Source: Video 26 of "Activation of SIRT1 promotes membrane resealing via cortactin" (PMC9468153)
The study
The authors wound the plasma membrane of cultured cells and isolated mouse muscle fibres with a laser, film the response, and test what the deacetylase SIRT1, its activator resveratrol and the actin-binding protein cortactin do in it.

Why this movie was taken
It is the resveratrol-treated half of a pair; the other movie shows cells without resveratrol. The cells are COS7 expressing cortactin tagged with mCherry, shown here in green, so brightness reports the amount of tagged cortactin. One confocal channel, one panel, 100x oil objective. By the general methods, a 1 µm x 1 µm area is hit by a 405 nm laser (15 pulses, about 20 s in total), near the middle of a concave cell edge not touching other cells. Images are taken every 5 s for 20 s before injury and for 4 min after it. No clock, scale bar or mark of the wound is visible in the first and last frames.

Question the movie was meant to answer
Does the distribution of cortactin at the wounded edge change after laser injury in a resveratrol-treated cell, or not?

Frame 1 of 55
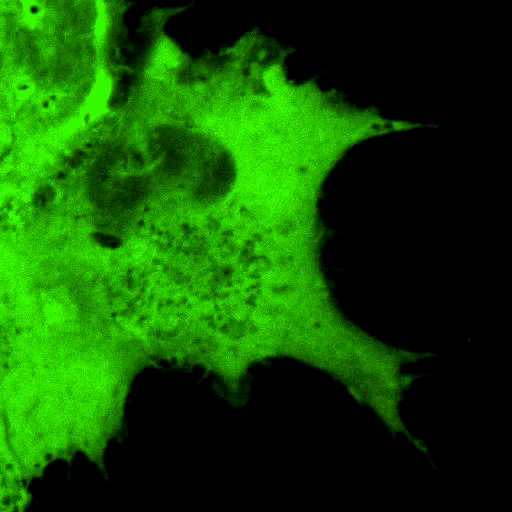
This COS7 cell holds a large cytosolic pool of cortactin, a protein that binds actin filaments and helps Arp2/3 build and stabilise branched networks. In other cells, a plasma membrane tear lets calcium in. Vesicle fusion and membrane remodelling reseal the hole, while cortical actin is cleared and rebuilt around it. Deacetylation, by SIRT1 or HDAC6, is known to strengthen cortactin's grip on actin, so resveratrol, by activating SIRT1, might favour its recruitment to a wound. The laser will test whether cortactin redistributes at the injured edge.

By the stated timing, the cell is still uninjured. Cortactin-mCherry fills the cytoplasm and is low in the nuclear region, which looks lobed or may be two overlapping nuclei. Small dark holes below it are probably vesicles or other organelles that exclude the protein. The cell is anchored at tapering tips, and the smooth concave margins between them are probably spanned by contractile actin under tension. These free margins, candidate wound sites, carry no distinct cortactin band or spot. The brightest strip lies where the cell seems to meet a neighbour, and could be junctional or ruffling cortactin or simply thicker, overlapping cytoplasm. Near-saturated areas could hide modest enrichment there.

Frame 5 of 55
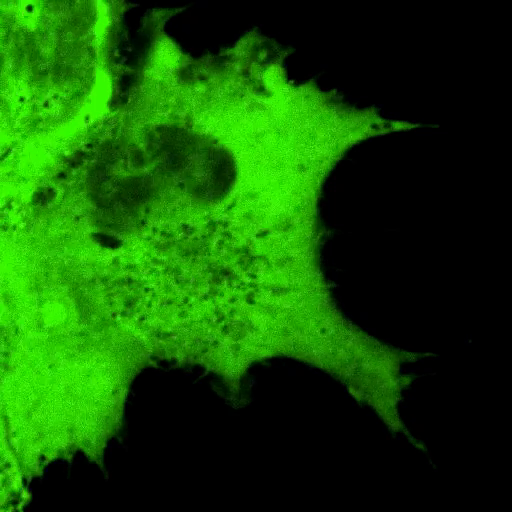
The cell is still at its resting baseline. Over about 20 s cortactin neither gathers at nor leaves the smooth concave margins, and no breach, bleb or retraction appears. The unchanged arcs between the same anchored tips suggest that adhesion and cortical tension are in balance. By the stated timing this is about the end of the pre-injury period, so resveratrol alone has not produced a visible cortactin band at these edges, though a thin one could be hidden in the bright cytoplasmic pool.

The cytoplasm is active even so: the small cortactin-excluding bodies below the nucleus and in the neighbouring cell shift and rearrange between images, while the nuclear outline and the large dark inclusion beside it hold still. That mobility fits vesicles or other organelles carried along microtubules or jostled by the cytoplasm, probably with some moving in and out of the focal plane. It sets the background against which any wound response must stand out.

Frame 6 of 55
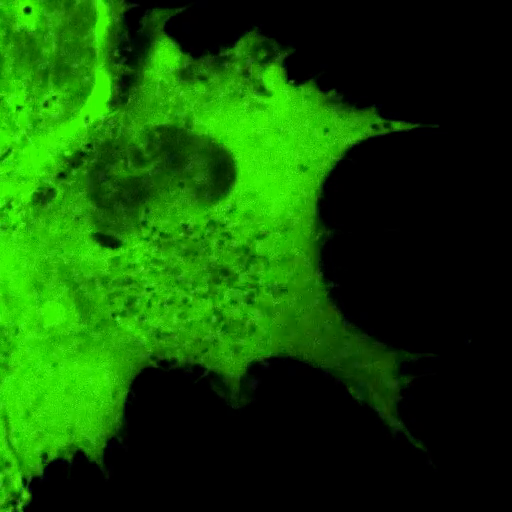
The laser has probably now struck the concave margin at the base of the lower arm. Cortactin-mCherry signal has fallen there and throughout the arm, grading smoothly into the unchanged cell body, while the upper arm and the neighbouring cell keep their brightness. A loss this local is probably mostly bleaching: mCherry passing through the spot during the roughly 20 s of pulses goes dark, and freely diffusing cortactin carries the loss well beyond the 1 µm target. The arm looks dimmest because it is narrow and nearly closed off, so fresh protein must come from the cell body. This suggests that much of the cortactin here is soluble. Leakage of cytosol through a tear could add to the loss, and the two cannot be separated yet.

The margin keeps its arc and its anchored tips, with no obvious hole, bleb or retraction, so cortical tension has held. No cortactin has gathered at the edge yet, and bleaching could mask a small early recruitment.

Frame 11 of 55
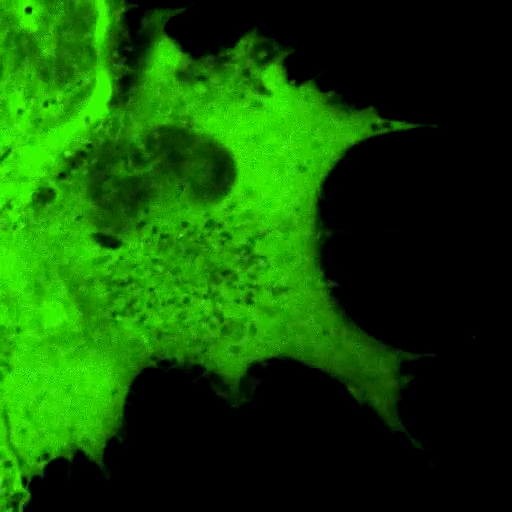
Fresh cortactin-mCherry is spreading into the bleached region from the cell body. Over about 25 s, the base of the lower arm brightens first and the shaft follows, while the far end stays dimmer, so the steep gradient flattens outward. The upper cytoplasm of the same cell dims by a few percent over the same period while the neighbour does not, as expected if bleached and unbleached molecules are mixing within the injured cell rather than being bleached by imaging. This supports the earlier reading that bleaching caused most of the loss and that a large share of cortactin is soluble and mobile. Continuing heavy leakage would work against such refilling, so any tear is probably small or already closing, but this marker cannot show resealing directly.

The refilling is broad and follows the cytoplasm; no cortactin band or spot stands out at the presumed wound margin. Recruitment through actin binding should raise the edge above the cytoplasm beside it, which has not happened yet. The concave margin keeps its overall arc, with at most a very slight outward shift at the base of the arm, so the cell's tension-bearing cortex and its adhesions are still holding.

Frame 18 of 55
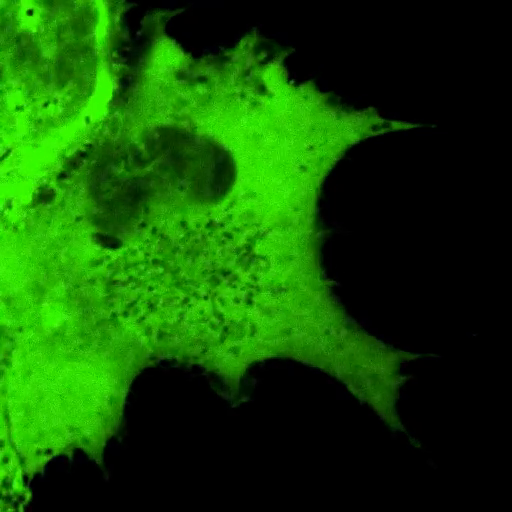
The cell has begun to push its injured side outward. Where the large concave margin meets the base of the lower arm, a dim sliver of cortactin-poor cytoplasm now lies slightly beyond the former edge, advanced by roughly a twentieth of the arm's width, while the arc farther toward the upper arm has not moved outward. A thin lamella growing from the edge would look like this, as would slow local bulging of a weakened cortex; without an actin or membrane marker the two cannot be told apart.

Cortactin is still evening out between the cell body and the lower arm, but more slowly than before. Over about 35 s most of the arm regains some 85% of its pre-injury brightness, and the base and shaft level off late in the interval. Since the arm was dimmer than the body before injury too, most of the remaining difference is probably thinner cytoplasm. About a minute after the presumed injury, no cortactin band or spot rises above the adjacent cytoplasm, so this cell shows no clear recruitment yet. In laser-wounded HeLa cells, wound F-actin rises over tens of seconds to minutes (PMC6636100), so a later response remains possible. The anchored tips and retained cytosol argue against a large, persisting breach.

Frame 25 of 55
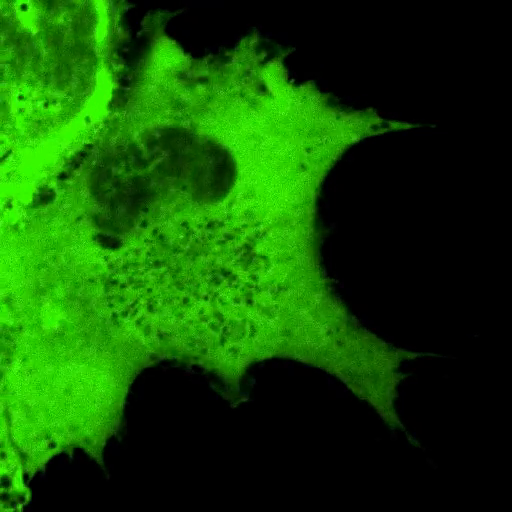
The injured edge keeps advancing, although no compact cortactin focus has formed. About a minute and a half after the presumed injury, the margin at the base of the lower arm has moved outward by roughly a tenth of the arm's width, and the newly covered strip is much dimmer in cortactin than the cytoplasm behind it. The upper part of the same arc draws in very slightly over the same time, so the outward movement is local. It is probably a thin protrusion driven by new actin at the injured cortex, though pressure bulging a weakened edge is possible. Within the advancing strip, a barely brighter bump may be starting, but it is still dimmer than the cytoplasm just inside it and could be a small difference in thickness.

Refilling of the arm from the soluble pool is over: the arm no longer gains brightness and its shaft fades slightly. The far cell body and the neighbour hold almost steady, so bleaching by imaging is small. Resealing could already have occurred, since vesicle fusion and membrane repair are invisible to this marker. The cortactin-excluding organelles keep shuffling as they did before injury, with no visible stream toward the margin.

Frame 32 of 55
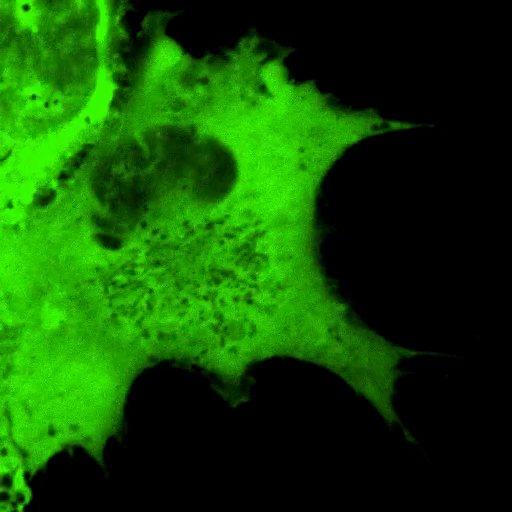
The wounded edge may now be starting a local cortactin response. Where the large concave margin runs into the base of the lower arm, a small patch becomes distinct early in this interval and persists: it is brighter than the margin on either side of it, though not yet brighter than the cytoplasm deeper in the cell. A cortactin-poor notch has opened on its arm side. The patch sits at the former cell edge, on ground gained since injury, which suits cortactin binding newly branched cortical actin in an advancing cortex. A small ruffle or local thickening of cytoplasm could look the same about two minutes after the presumed injury.

The lower arm is meanwhile reshaping. Its margin on the wound side continues outward, its opposite margin starts to draw in, and its blunt end pulls back, while one thin tip process lengthens. The arm is therefore shortening and leaning toward the wounded side, perhaps because cortical tension or adhesion has changed. The organelles below the nucleus look more elongated and netlike, and the bright folds across the nuclear region, perhaps nuclear-envelope grooves, have changed outline. Since both changed together, a slight focus shift may contribute alongside normal movement; neither shows a wound response.

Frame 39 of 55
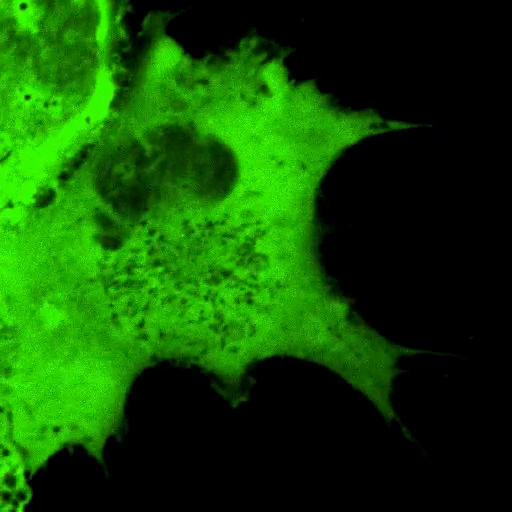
The cell now appears to be building a small cortactin-rich structure at the injured edge. The patch where the large concave margin meets the base of the lower arm has persisted for about 35 s, pushed out a small bump, and late in the interval brightened until it just exceeds the cytoplasm immediately inside it. Bleaching recovery had already levelled off, and simple diffusion should not make one spot exceed its surroundings, so local retention is more likely: cortactin probably binds and stabilises Arp2/3-branched actin as the cortex is rebuilt. Almost three minutes after the presumed injury, this makes recruitment more convincing and places the wound probably here. A small ruffle that thickens the cytoplasm would look similar, and without an actin or membrane marker the two cannot be separated.

The surrounding edge is still moving outward, by now about a fifth of the arm's width at this site, and a thin fringe extends along the neighbouring margin. The cortactin enrichment is confined to the patch, but the shape change is not: the arm's far margin and blunt end continue to draw in. The dark inclusion beside the nucleus fades slightly as a second cortactin-poor body becomes distinct next to it, probably through drift in depth, and the organelles keep shuffling as before.

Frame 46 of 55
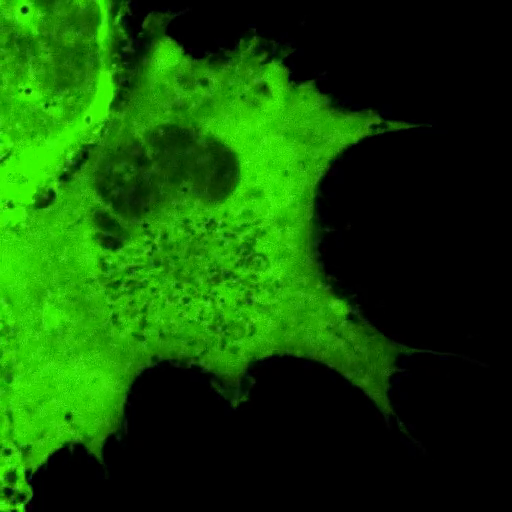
The wounded edge is now concentrating cortactin. Over about 35 s the faint patch at the base of the lower arm has become a compact spot, about a fifth brighter than the nearby cell body and brightest late in the interval. The nearby body barely changes and the arm fades slightly, so the spot is gaining protein against a level background, which general refilling after bleaching cannot explain. Cortactin is probably being drawn from the soluble pool and held on branched actin, as the cortex is rebuilt some three minutes after the presumed injury. Growth at one persistent place strengthens the case for recruitment, although a small ruffle or membrane fold could still add thickness.

The spot straddles the position of the original edge and sits just inside a dim, uneven fringe, with a dark cortactin-poor gap on its arm side. The margin at the base of the arm has advanced by about a quarter of the arm's width since injury, while the arm's opposite margin and blunt end keep drawing in. The focus is therefore local, but it is part of a wider reshaping of this side of the cell. Resveratrol may favour this through SIRT1, but only the untreated cell can test that.

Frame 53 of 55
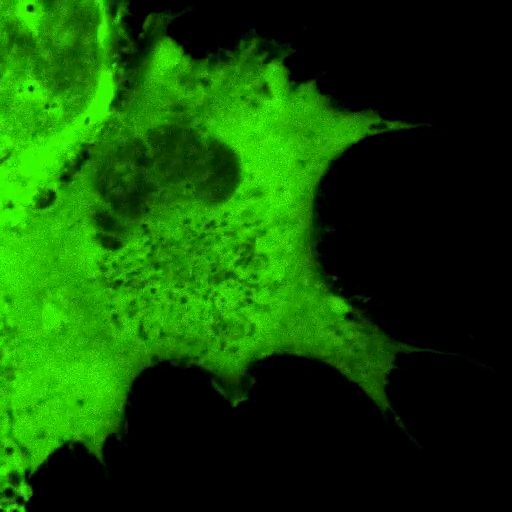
The injured edge is holding its cortactin focus instead of dispersing it. Nearly four minutes after the presumed injury, the compact spot at the base of the lower arm is about a third brighter than the cell body beside it. Its peak rises only slightly and levels off early in the interval, while it becomes broader and more drawn out along the margin, so accumulation has probably slowed towards a plateau. Soluble protein would even out within this time, so the spot suggests a maintained scaffold, probably branched actin that cortactin binds and stabilises while individual molecules may still exchange.

Beside the spot, toward the arm, a small cortactin-poor gap remains, and the dim fringe beyond it now carries fine projections a little further out. This suggests that the edge is still remodelling, and keeps a ruffle or membrane fold possible as a contributor to the brightness. The intense enrichment stays at this one site, but the thin fringe runs along the neighbouring margin on both sides, and the arm's blunt end and opposite margin continue to draw in. The organelles below the nucleus keep shuffling as before.

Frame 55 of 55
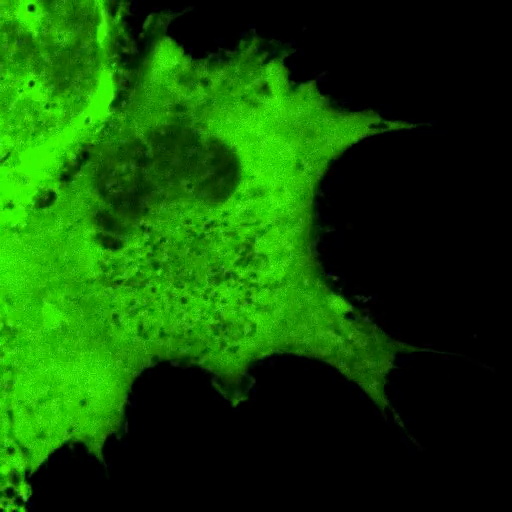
The cell keeps its cortactin focus at the presumed wound to the end of filming, about four minutes after injury. Over these last 10 s the spot at the base of the lower arm holds its brightness and place, with the small cortactin-poor gap and dim fringe still beside it, which fits a plateau in which binding and release roughly balance. The cortactin-excluding organelles below the nucleus and in the neighbouring cell keep moving.

Over the whole movie, then, cortactin does redistribute in this resveratrol-treated cell: an early local loss, probably bleaching, refills from the soluble pool; the margin at the base of the arm starts to move outward within about a minute; and a compact focus then builds there from about two minutes and persists. Retention on rebuilt branched actin is the likeliest cause, though a membrane fold could add brightness. The cell side did not stay still: the wound-side edge advanced while the arm's opposite margin and blunt end drew back. The retained cytosol suggests that the cell survived without a large lasting breach, but resealing itself is not shown, and resveratrol's part depends on the untreated cell.

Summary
This COS7 cell keeps cortactin as a large soluble pool that can move through the cytoplasm and be held where branched actin forms. During the roughly 20 s baseline, no distinct cortactin structure marks the concave margins and the edge is still. Just after the presumed injury (frame 6), the lower arm and its base lose roughly half or less of their signal, probably mostly because the laser bleached mCherry; leakage may add to the loss. Unbleached cortactin spreads in from the body over the next 25 s (frame 11), and most of the arm levels off at about 85% of its starting brightness by about a minute (frame 18). From about then, the margin at the base of the arm moves outward as a dim strip, reaching about a tenth of the arm's width by frame 25 and a quarter by frame 46, while the arm's opposite margin and blunt end draw back. A faint patch on this advancing edge becomes distinct at about 2 min (by frame 32), exceeds the cytoplasm just inside it at about 2 min 50 s (frame 39), is a compact spot by about 3 min 20 s (frame 46) and then plateaus to the end (frame 55). Cortactin is probably retained there on rebuilt cortical actin. The cell keeps its cytosol, arguing against a large lasting breach, but membrane resealing is not shown.

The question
Yes, cortactin distribution changes at the presumed wounded edge. No focus is present there in frames 1, 5, 11 or 18, and at most a barely brighter bump in frame 25; a faint patch is distinct in frame 32, strengthens by frame 39, is unmistakable in frame 46, and persists in frames 53 and 55. The early dimming in frame 6 is a separate change, probably bleaching. The movie answers the question clearly for a late local enrichment in this cell, but only partly for its cause. The wound is unmarked, and a ruffle or membrane fold could thicken the cytoplasm and brighten the spot. This movie cannot say whether resveratrol or SIRT1 was needed.

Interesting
First, cortactin refills the arm, and the edge starts to advance, well before the focus appears. Supply may therefore not be limiting, and the focus may need actin binding sites made during the protrusion. I am confident of the order and only moderately of the reason; imaging actin, Arp2/3 and cortactin together, with an Arp2/3 inhibitor, would test it.

Second, the focus straddles the position of the original edge, beside a cortactin-poor gap and behind a fine projecting fringe (frames 53 and 55). The gap could be a vesicle, a membrane fold or a cleared cortical zone. The arrangement is clear, its identity is not; a membrane dye, an actin marker and z-stacks would separate these.

Third, the arm shortens and leans toward the wounded side: its blunt end and far margin pull in, increasingly after frame 25, while one thin tip process lengthens. Wounding might alter tension or adhesion away from the focus, although ordinary motility could do this. I am sure of the shape change but unsure of its cause; mock-irradiated cells, adhesion markers and myosin inhibition would test it.

